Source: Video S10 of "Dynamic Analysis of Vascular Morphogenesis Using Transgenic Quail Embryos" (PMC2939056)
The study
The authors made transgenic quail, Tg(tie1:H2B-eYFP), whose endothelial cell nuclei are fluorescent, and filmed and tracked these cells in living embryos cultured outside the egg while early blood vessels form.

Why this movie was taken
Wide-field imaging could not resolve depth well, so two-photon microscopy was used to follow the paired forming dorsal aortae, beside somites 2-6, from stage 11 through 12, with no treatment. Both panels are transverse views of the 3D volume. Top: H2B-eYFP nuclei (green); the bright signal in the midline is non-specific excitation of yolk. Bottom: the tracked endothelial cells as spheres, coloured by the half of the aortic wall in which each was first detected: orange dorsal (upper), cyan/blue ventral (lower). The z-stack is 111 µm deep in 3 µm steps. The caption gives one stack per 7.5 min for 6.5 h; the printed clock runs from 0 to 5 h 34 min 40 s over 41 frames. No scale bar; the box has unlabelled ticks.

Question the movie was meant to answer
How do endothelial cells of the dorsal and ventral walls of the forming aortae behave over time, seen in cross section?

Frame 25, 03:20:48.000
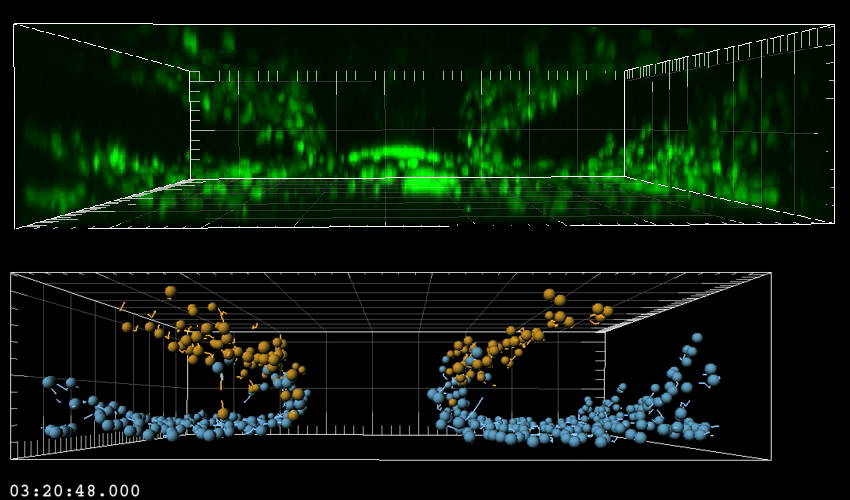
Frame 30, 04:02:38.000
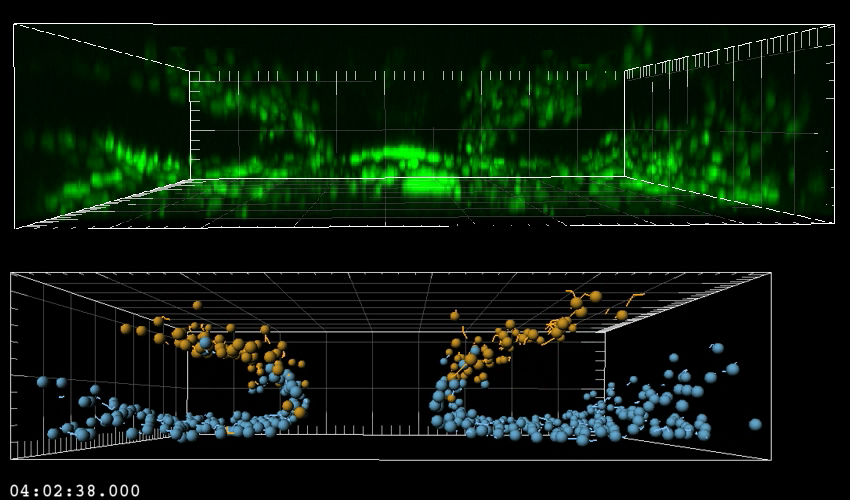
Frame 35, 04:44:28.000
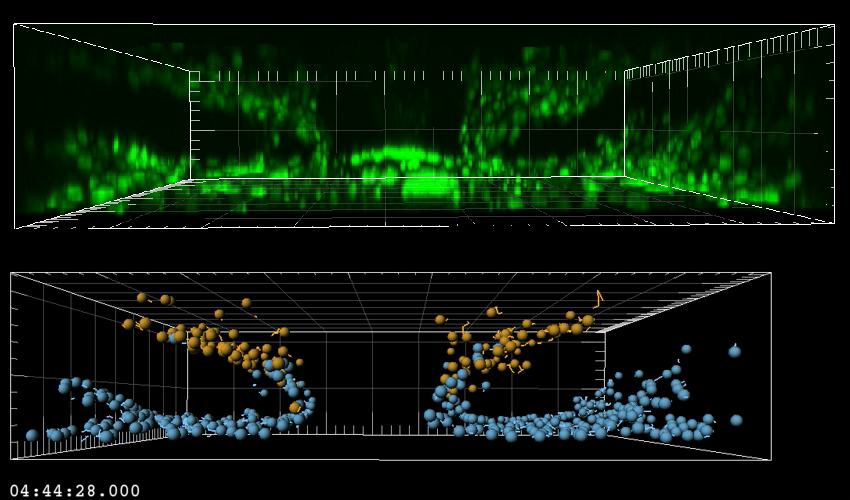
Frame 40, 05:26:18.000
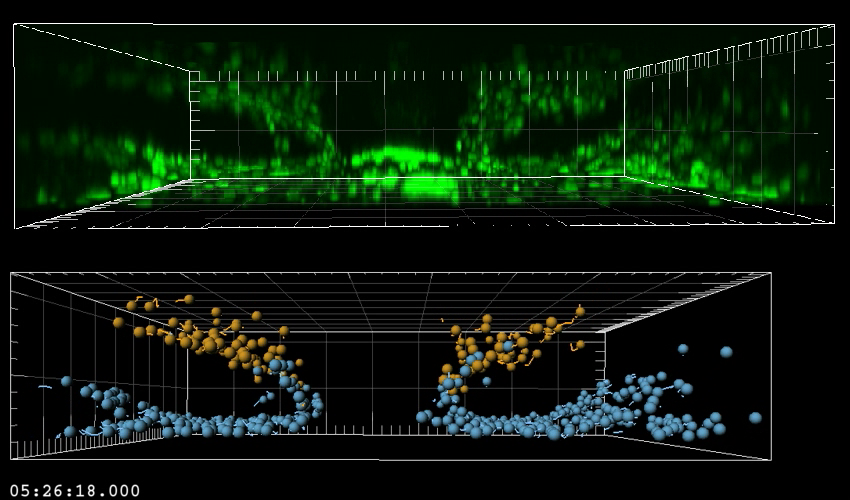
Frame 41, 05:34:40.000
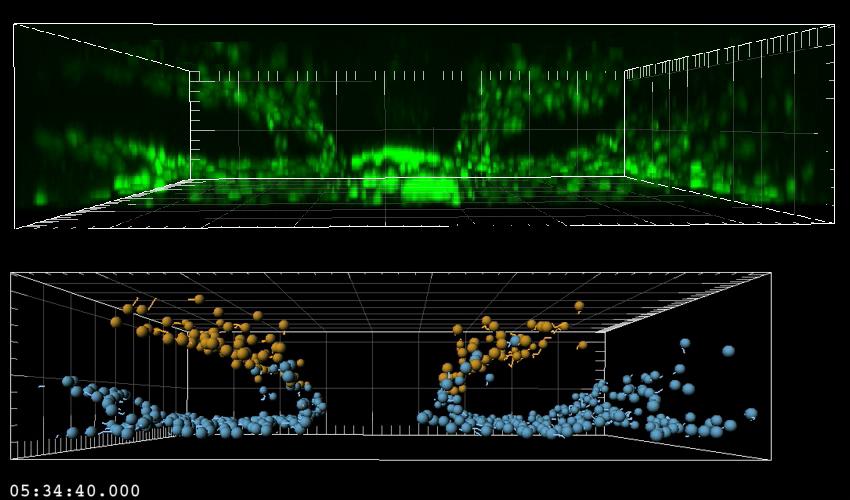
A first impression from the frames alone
Ventral-origin cells seem to travel laterally within the roof, as if the wall turns over: floor to medial wall to roof. Seen: in the second aorta, ventral-origin spheres are among inner roof cells from about frames 23-25. By frames 39-41 one sits well lateral among dorsal-origin neighbours. In the first aorta, a ventral-origin cell enters the roof around frames 28-29 and sits farther lateral by about frames 34-37, although it came through the interior. Ventral-origin cells also rise in the medial wall from about frame 9. Inference: some endothelial cells may circulate round the wall, with medial drift in the floor, ascent at the medial edge and lateral drift in the roof. This goes beyond random mixing and would bring splanchnic-side cells into the roof. Established: in birds the aortic roof is later supplied partly by somite-derived cells, so an early ventral contribution would matter. The notes record single shifts but not this shared direction.

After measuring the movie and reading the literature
Aortic floor cells climb; roof does not circulate
In one quail embryo's forming aortae, floor cells stream toward the midline and climb the inner wall, and a few reach the roof, but most roof cells (211 of 331 tracks) do not move outward, so the wall as a whole does not turn over like a conveyor.

Two paired vessels, the dorsal aortae, assemble beneath the somites of the early quail embryo. The first reader saw ventral-origin cells in their roofs and proposed that the wall turns over: in along the floor, up the medial wall, out along the roof.

The claim needs a shared outward motion of the roof, and that test came out against it. In the longitudinal movie of the same embryo, where rostral motion cannot mimic lateral motion, only 120 of 331 dorsal-origin tracks move laterally. With drift common to both aortae removed, their lateral speed is 0.02 um per frame [-0.16,0.20] from frame 23 on. The same measure finds the floor flow easily: 750 of 825 ventral-origin tracks are not lateral, and the mean is 1.74 um per frame toward the midline. Next to the medial edge, where a conveyor must turn outward, roof cells still move medially on both sides.

The first two steps are real. Ventral-origin nuclei climb the medial wall on both sides from about frame 9. A few reach the roof, and two shift laterally there, one per aorta. The right one moves about 40 pixels from frame 24 to 41, with uncertain identity at frames 31-34. The reported left cell is two cells: one stays near x = 200 until its track ends, the other goes on to x = 168. Both came through the interior.

Some results lean the other way. One aorta's outer roof moves outward at 0.57 um per frame, while its partner's moves inward. The left roof drifts outward on screen in the transverse movie, though this is lost after a noisy perspective correction. Video S8 could not decide: my flow measure missed even the ventral flow reported there. Motion of the somites was not subtracted, and the true 3D tracks are not available.

The paper already tells this story. It describes mirror-image helical motion, medial floor flow, dorsal redirection and intermixing, and says the roof lacks a matching flow; Figure 5d draws roof arrows both ways. A review describes somite-derived cells entering the avian roof and displacing splanchnic cells to the floor.

What remains is small: two ventral-origin cells deeper in the roof than the boundary intercalation in Figure 5d. With one embryo, labels from first detection rather than lineage, and possible track swaps, this is a lead only; its cause is untested.

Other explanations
1. Full wall turnover with one angular sign on both sides: about 4%. For: medial floor flow, ascent, 2 lateral individual shifts, one aorta's outward outer roof. Against: 120 of 331 lateral roof tracks, drift-free roof speed 0.02 [-0.16,0.20] late, medial motion at the inner roof on both sides.
2. Turnover or outward spreading in one aorta only: about 15%. For: that aorta's outer roof, +0.57 um/frame. Against: its inner roof moves medially, so the roof spreads rather than circulates, and drift common to both sides (-0.38 um/frame late) contributes.
3. Perspective of the 3D box: about 60% likely to explain part of the left-image roof drift. For: near/far scale about 1.8, rostral speed 3.5-4.2 um/frame, and the drift is lost after correction. Sphere radius changes +0.24%/frame [-0.27,0.76]: consistent with approach to the viewer, but it does not exclude no change. Against: estimated to account for only about 8 of 40 px for the right roof cell (inference).
4. Swapped or mislinked tracks: about 25% for any single roof cell. For: two left cells read as one, and an orange sphere drops to the floor in the left aorta in frames 22-29 beside the blue one that rises through the interior. Against: tracks were manually validated.

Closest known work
Nearest: PMC2939056 (source, opened): the same medial flow, dorsal redirection, intermixing and apparent circulation. It says the roof lacks a systematic flow, which my counts support. Left as new: only 2 lateral shifts of ventral-origin cells inside the roof.
PMC7717972 (opened, passages): review; somite-derived cells enter the avian aortic roof and gradually displace splanchnic-derived cells to the floor. This implies the early roof includes splanchnic-derived cells; no cell-level lateral drift.
PMC10495111 (opened, passages): zebrafish somite-derived cells occasionally in the roof, suggesting a path from roof to floor; opposite direction, other lineage.
PMC7986287 (opened, passages): mouse Tal1-positive cells migrate from the yolk sac into the dorsal aortae; no wall turnover in the passages read.
PMC5400512 (search hit, not opened): avian Nkx2.5-marked angioblasts contribute to aortic hemogenic endothelium.

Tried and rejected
Colour centroids for turnover: too crude, membership changes. S10 radius-based perspective correction: noisy; even its floor positive control is marginal (-3.03 [-5.72,-0.20] and -2.44 [-5.26,0.38] um/frame), so its null for the roof is weak and S9 is the main test. First S9 detector returned nothing, rerun in a check. S8 block matching: it recovers an imposed 3 px shift but finds no medial flow in the ventral panel, where the caption reports one, so its dorsal null does not count. S9 and S10 left/right look mirrored (ventral tracks 487 vs 338; more blue at right in S10); inferred, and not relied on.

